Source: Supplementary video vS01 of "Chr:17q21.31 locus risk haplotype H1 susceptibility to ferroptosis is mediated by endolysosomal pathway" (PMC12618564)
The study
The authors make neurons from human iPSC-derived neural progenitors by NGN2 expression. The donors are healthy and carry one of two versions (haplotypes H1 and H2) of a region on chromosome 17. The authors compare neurons grown with antioxidants in the medium (plusAO) and neurons kept without them for weeks, a model of mild chronic oxidative stress.

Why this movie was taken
It is one of four matching time-lapses (H1 and H2, each with and without antioxidants). This one shows H1 neurons (line diku) with antioxidants, the control condition, at day 8 of differentiation. The single greyscale channel is Calcein-AM, a live-cell dye the paper uses to show cells and their axons. Spinning-disk confocal, one panel, one frame every 20 min for 5 h. The printed clock runs from 00:00 to 05:00; it is marked "min" but reads as hours:minutes. Scale bar 100 pixels (no micrometre value given).

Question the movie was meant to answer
How do the axons and cell bodies of H1 neurons with antioxidants look over 5 h, and does their shape change?

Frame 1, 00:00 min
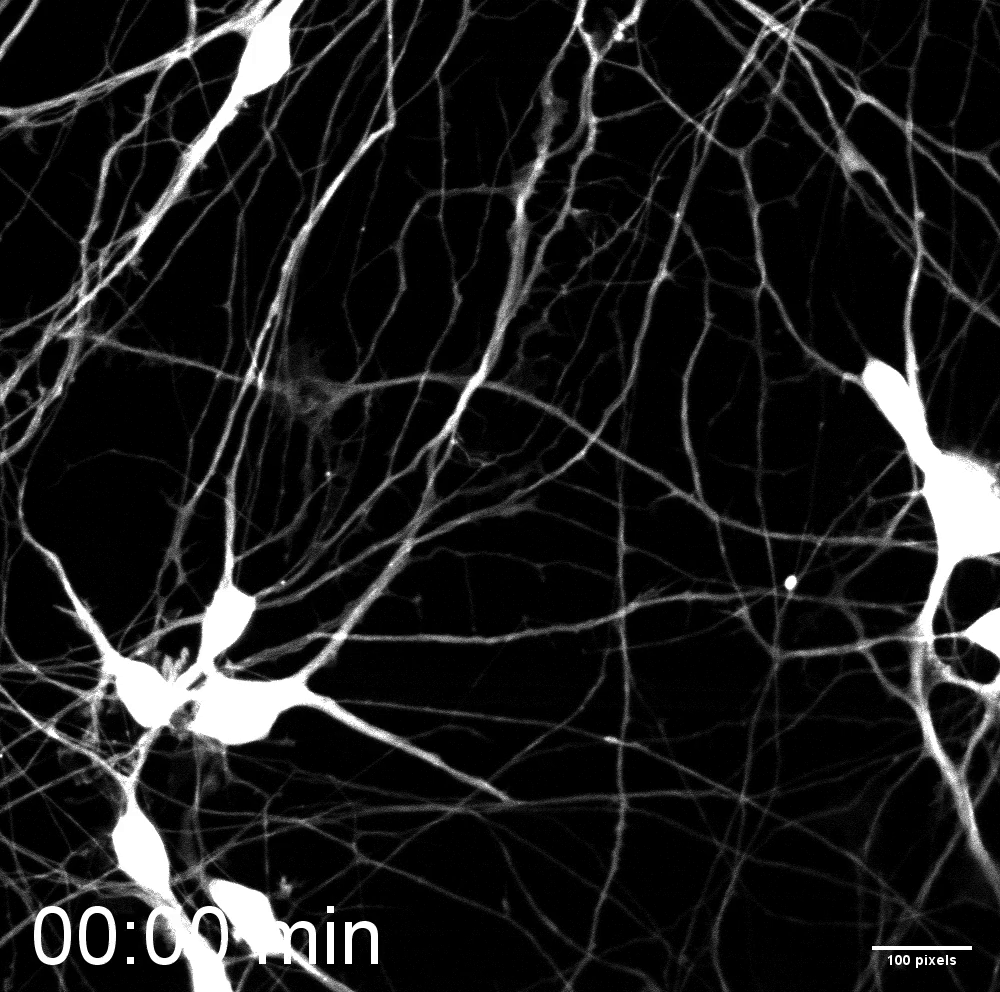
These are young human neurons, forced out of the progenitor state by NGN2 and now wiring into a network at day 8. Calcein-AM becomes fluorescent when esterases inside a living cell cleave it, and an intact membrane then retains it, so signal reports live, sealed cytoplasm; thick somata saturate while thin neurites stay dim. Microtubule bundles support each neurite and carry motor-driven cargo from the soma, while actin builds the growth cones and filopodia that explore. The chromosome 17 H1/H2 region is known from other work to include MAPT, which encodes the microtubule-binding protein tau, making axon integrity a sensible readout. Here antioxidants help buffer reactive oxygen species, so this H1 culture sets the baseline for 5 h of shape change.

At the start the network looks healthy. Smooth-edged somata, several gathered in small clusters, send out tapering processes that continue as long, mostly unbroken neurites, some running together in bundles. Calcein alone cannot separate axons from dendrites, though the longest thin ones are probably axons. Widespread beading or fragmentation is absent. Short side spikes and finger-like protrusions among the clustered somata suggest active actin, and a faint, frayed expansion along one neurite may be a growth cone or a flattened cell. Only later frames can show whether these structures move.

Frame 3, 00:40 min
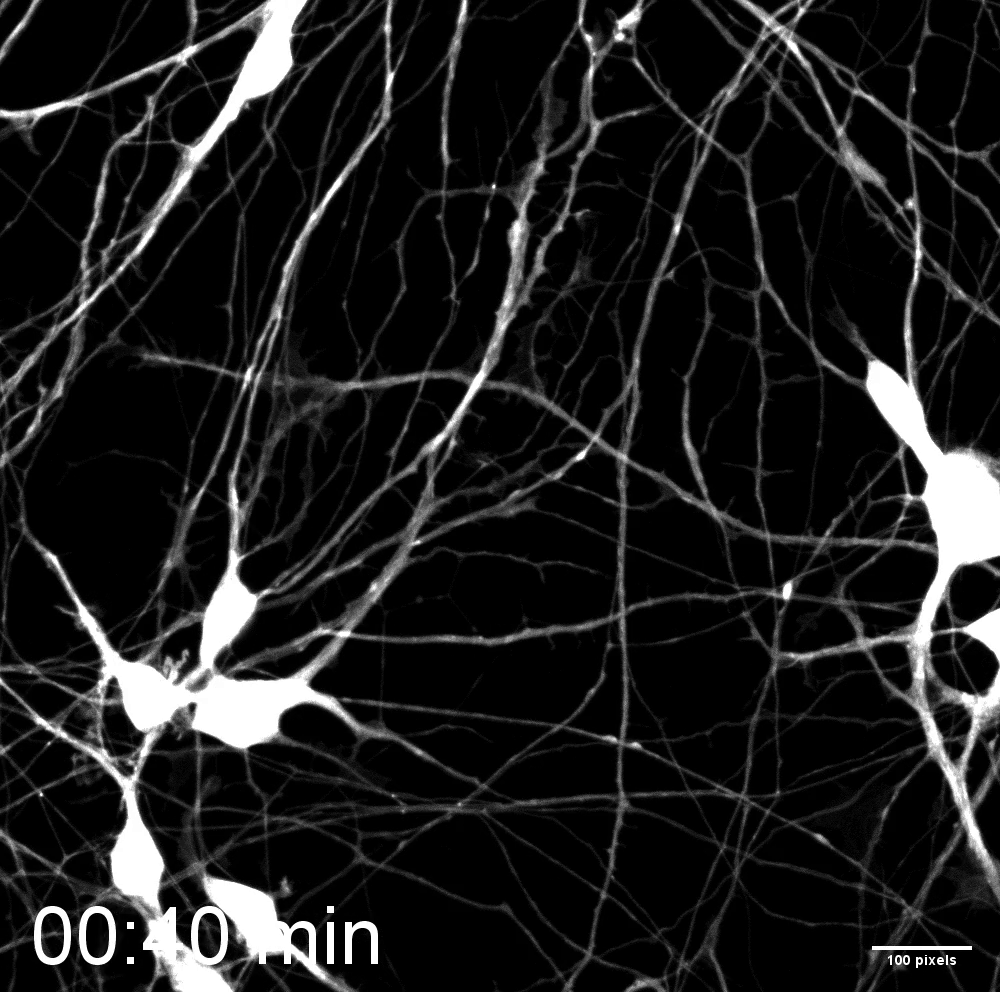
The neurons keep their network intact while reworking individual processes, so remodelling rather than degeneration dominates these 40 minutes. The long neurite from the large right-hand cluster reached a crossing bundle at first; by 00:40 its far end has pulled back by a little over one soma width to a frayed tip, most likely a growth cone that lost its hold. In the lower cluster, one soma's thick, straight process holds its shape to 00:20, then kinks and thins beyond a new swelling, perhaps because adhesion or tension changed or cytoplasm moved along it. Other processes gain: along a thin neurite in the upper part of the network, a thicker segment with a finger-bearing front advances about two soma widths between 00:20 and 00:40, as a growth-cone-like wave would, or a second neurite growing along the first.

The faint expansion reshapes but stays in place on the long neurite's shaft, well behind the withdrawn tip. It is therefore not the terminal growth cone; a wave-like expansion of the shaft or a flattened cell beneath it both remain possible. The looped, finger-like protrusions among the clustered somata hardly change, so they are not exploring quickly. Somata barely move and retain calcein, with no widespread beading, so isolated retraction looks compatible with healthy baseline turnover.

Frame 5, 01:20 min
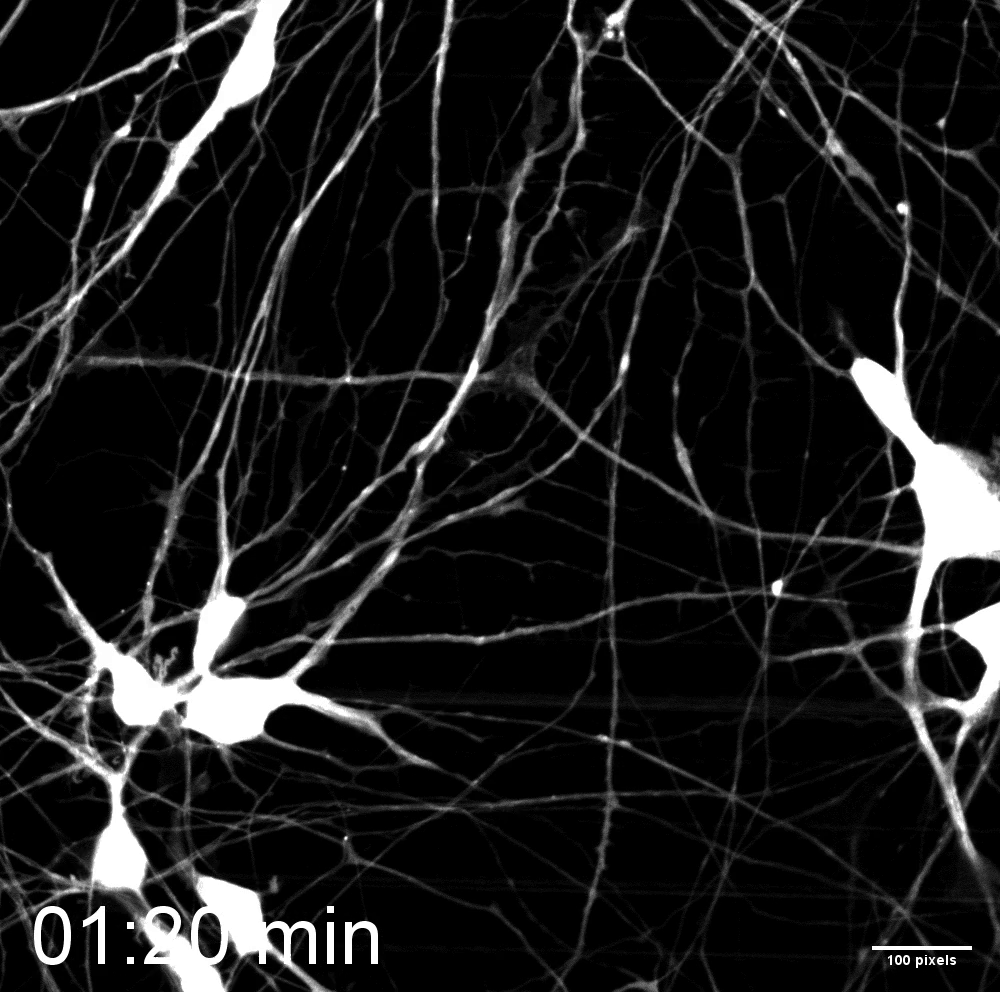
The long neurite from the right-hand cluster is growing again and probably adding a branch, so its earlier withdrawal was a reversible retraction. Its far end re-extends almost back to the bundle by 01:20, where the distal shaft is broad and fringed with a thin veil, perhaps as cytoplasm and membrane move outward.

By 01:00 the faint expansion has flattened into a thicker stretch of shaft, and a broad veil spreads from the neurite's bend nearer the soma; by 01:20 the veil has narrowed into a slender process with a fanned tip. This favours mobile, growth-cone-like membrane, although a dim sheet already lay beside the bend, so a flattened cell there is not excluded. In other neurons, actin-rich waves widen the shaft and let more microtubules polymerise inside it (PMC4805541). Calcein shows neither polymer, and another neurite crossing here remains possible.

The upper-left soma shifts between 01:00 and 01:20 by roughly 0.4 of its own width toward its thick process, as if pulled or as cytoplasm moved that way. The kinked process in the lower cluster now has a thicker, smoother base, so its swelling was not lasting damage. A few neurites carry isolated rounded swellings, but their shafts stay continuous and the somata retain calcein.

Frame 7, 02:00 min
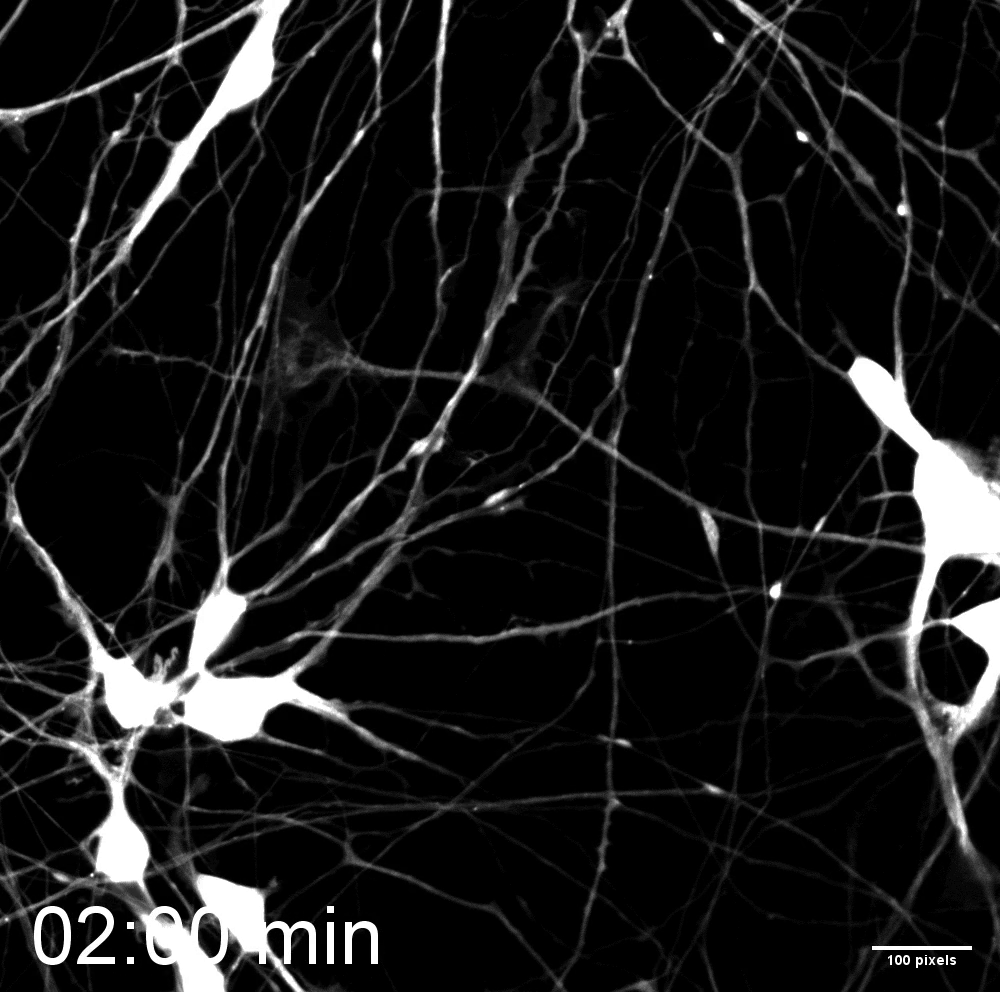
The right-hand cluster's long neurite regains the bundle and then lets go again while growth-cone-like membrane spreads behind its tip. At 01:40 its far end joins the bundle and a small veil appears partway out along the shaft, beyond the bend; by 02:00 the veil is a broad fan with a thick shaft behind it, and the ragged tip has withdrawn by nearly one soma width. In rat hippocampal neurons, growth cones retract transiently as an actin wave travels up to them (PMC5741660), which would fit; a new growth cone forming as the distal segment loses cytoplasm is the alternative. The side process at the bend shortens steadily, so the branch I suggested was only a transient probe.

Below the right-hand cluster, two stout processes come together: by 02:00 the gap between an arched process from the lower soma and the trunk beside it has closed. Zippering, in which adhesion between shafts outweighs their tension (PMC5478281), could do this.

Above the lower cluster, a neurite reaching down toward the somata ends in many splayed fingers by 02:00, consistent with adhesion loss and exploratory filopodia. Near the right-hand cluster, a spindle-shaped swelling moves along its neurite, suggesting flowing cytoplasm or a growth-cone-like wave rather than a fixed degenerative bead. Somata hold their shape and calcein, so turnover remains local.

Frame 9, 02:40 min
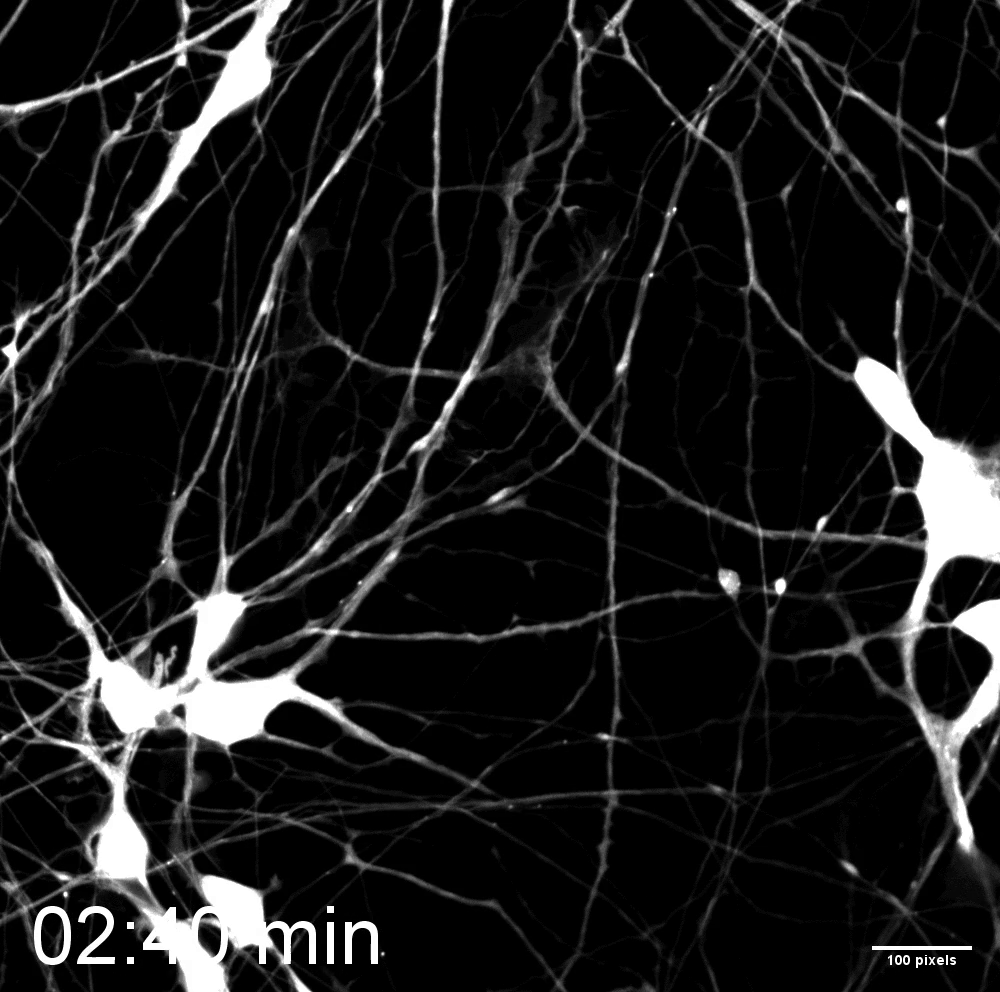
The long neurite from the right-hand cluster is redistributing its growth-cone-like membrane between two sites. The outer fan collapses by 02:20 and narrows into a slender, upturned process, while the bend spreads a veil and extends a frayed arm by 02:40. I called that side branch only a transient probe; the bend now looks like a recurrent site of outgrowth. The shaft changes from straight to bowed, suggesting local pull at the bend, and the far tip draws back another half soma width, trailing only fine filopodia toward the bundle.

Beside that bundle, a bright body with spread fingers enters along the network's edge and climbs about one soma width in 20 minutes, probably the growth cone of a newly arriving neurite. Below the right-hand cluster, the two joined processes form one trunk that thickens toward a blunt end, as if cytoplasm were flowing into it.

Above the lower cluster, the splayed end gathers into a compact node with thin legs reaching toward the nearest soma. Its retreat has stopped and it may be regaining adhesion, though calcein cannot show a junction.

The spindle-shaped swelling keeps travelling away from the long neurite and rounds up. Moving cytoplasm remains possible, but rounding also fits a retraction bulb. Neighbouring shafts and somata stay intact, so this is not spreading degeneration.

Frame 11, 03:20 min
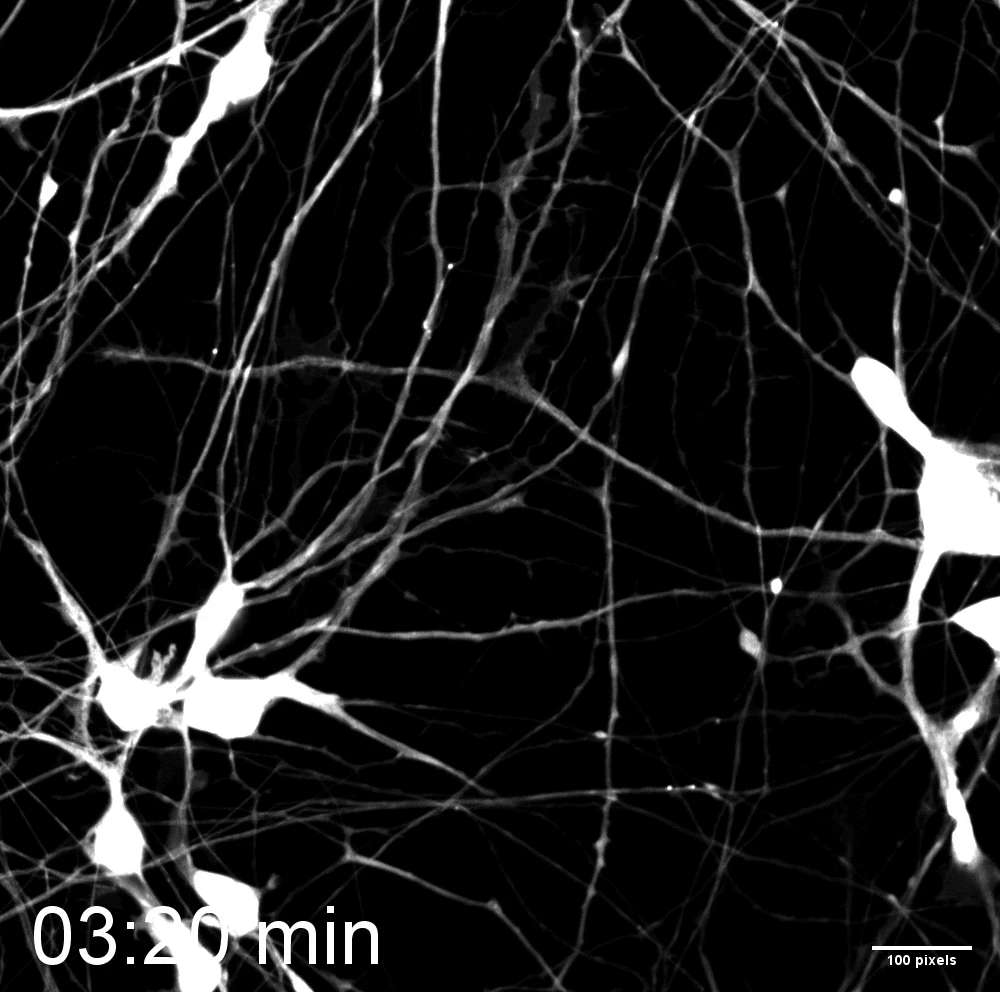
The right-hand cluster's long neurite is consolidating one path. The upturned process collapses by 03:00, and the stretch running straight ahead, which had thinned to a ragged tip, refills into a continuous, thicker shaft by 03:20. My idea that this segment was losing its cytoplasm for good was therefore wrong. The tip, carrying a small fan at 03:00, regains more than half a soma width but still stops short of the bundle. The bend slides and opens out while its veil and side arm shrink to a dim web, leaving a nearly straight shaft. A tip holding the substrate and pulling on the shaft, with membrane and microtubules redirected into it, would explain this; calcein shows only cytoplasm.

The newly arrived neurite climbs fastest: by 03:00 its bright body is about three soma widths farther on, trailing a thin process where none ran before, and by 03:20 it has nearly stopped and compacted into a wedge.

Above the lower cluster, the compact node splays, then withdraws and thins, so it did not regain adhesion.

The travelling rounded swelling shifts quickly by 03:00, then slows. Another near the cluster stretches and flattens toward its shaft, supporting reversible cytoplasmic swelling there. Below the cluster, the joined trunk's blunt end swells. Somata retain calcein, and most shafts remain continuous.

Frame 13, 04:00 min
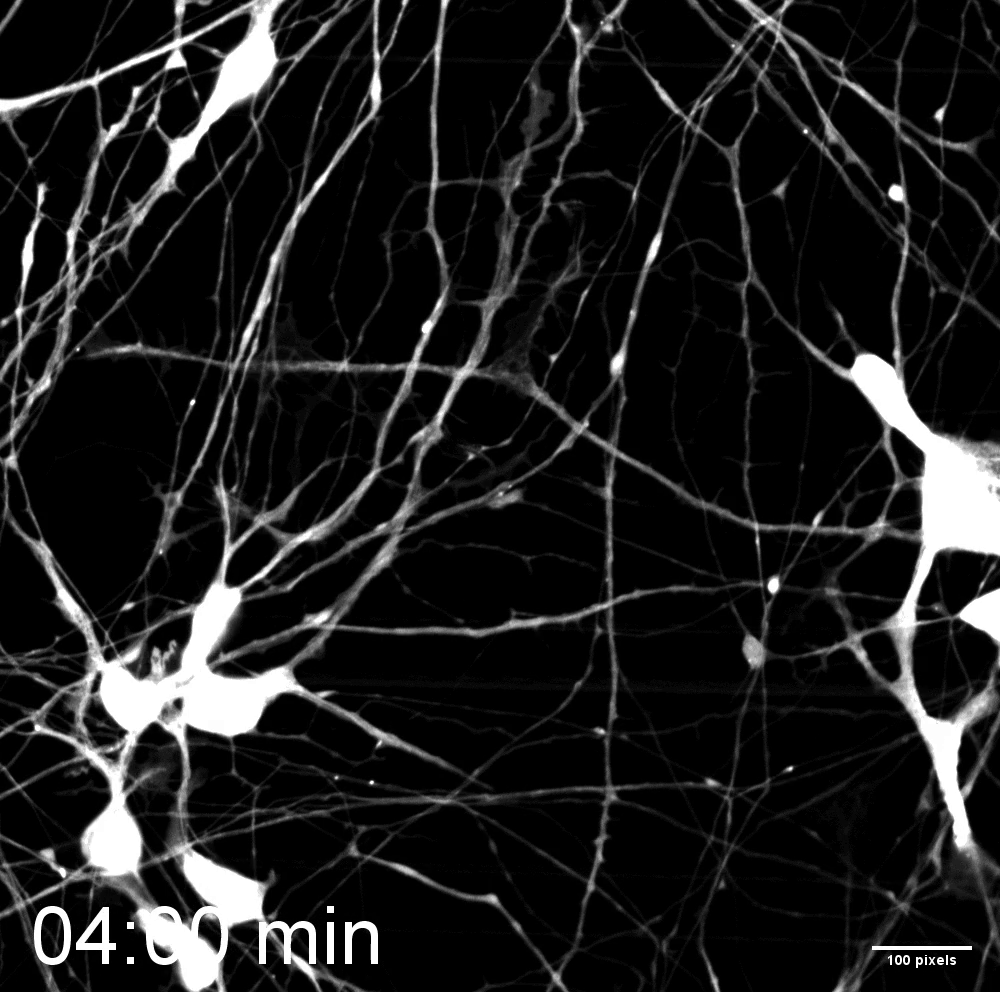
The neurons keep moving cytoplasm within intact processes, and the right-hand cluster's long neurite strengthens its chosen path. Its tip slips back slightly at 03:40, then advances by more than half a soma width by 04:00, and its distal shaft thickens and straightens, consistent with the pulling tip I proposed. The dim triangular web and side arm persist at the bend, so that site remains available for outgrowth.

In the lower cluster, by 04:00 the fork above the upper soma has moved outward along its process, and a web spans to a neighbouring neurite. Adhesion zippering two shafts together could do this, as in olfactory axon cultures (PMC5478281); new branching is an alternative. The thick wedge on the large soma's rightward process drains into a slender shaft, and below the right-hand cluster the bulges at the junction and trunk merge into one tapering body.

The newly arrived neurite, to the side of the upper-left soma, gives ground. Its wedge-shaped end drains after 03:40 into a spindle more than a soma width back toward where it came from, leaving a thin, dimmer tip ahead, as in a pause or partial retraction. The earlier travelling swelling has stalled and dims. Calcein-retaining somata and continuous shafts still argue against degeneration.

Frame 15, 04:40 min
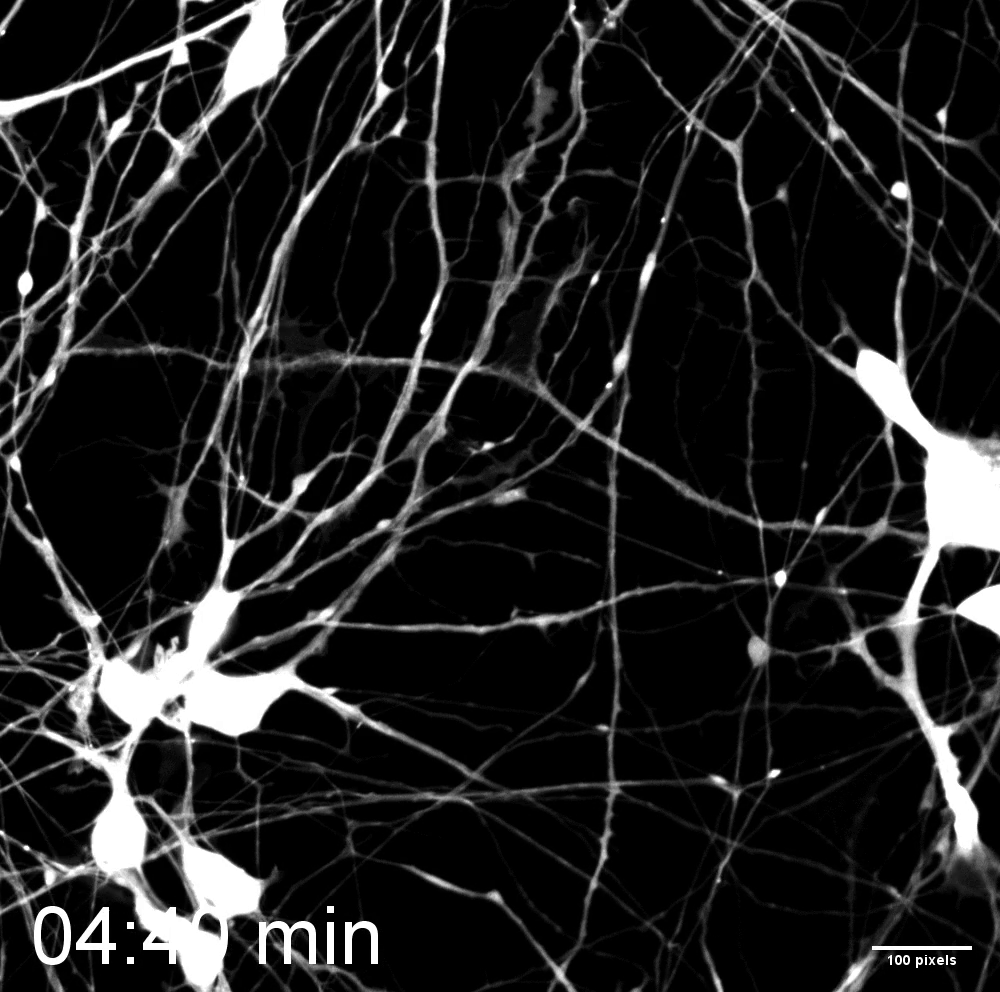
The neurons keep shifting cytoplasm and reshaping contacts within a persistent network. The long neurite regains the bundle ahead of its tip by 04:40, as it had at 01:40, while its distal shaft thins; tension or redistribution could explain this, but calcein cannot show whether contact has become firm adhesion.

Mostly by 04:20, the upper-left soma's thick process drains, leaving a rounder soma and a slender shaft. At the same step the soma slides back by about 0.4 of its width, undoing its shift of 01:20, as it would if tension in that process fell or its cytoplasm returned to the cell body. The nearby spindle retreats about another soma width and rounds up, then turns slightly outward again, which favours mobile cytoplasm over a fixed degenerative bead. Below the right-hand cluster, the tapering trunk narrows near its junction while its far end broadens and its side arm thins.

In the lower cluster, the web beside the fork narrows to slender strands and a swelling appears on the branch, so progressive zippering looks less likely. The retreating splayed end thickens again. Beside this cluster's left soma, a process develops a blunt knob near a mottled patch: local retraction or ruffling is possible, but early damage cannot be excluded. Somata retain calcein, without widespread fragmentation.

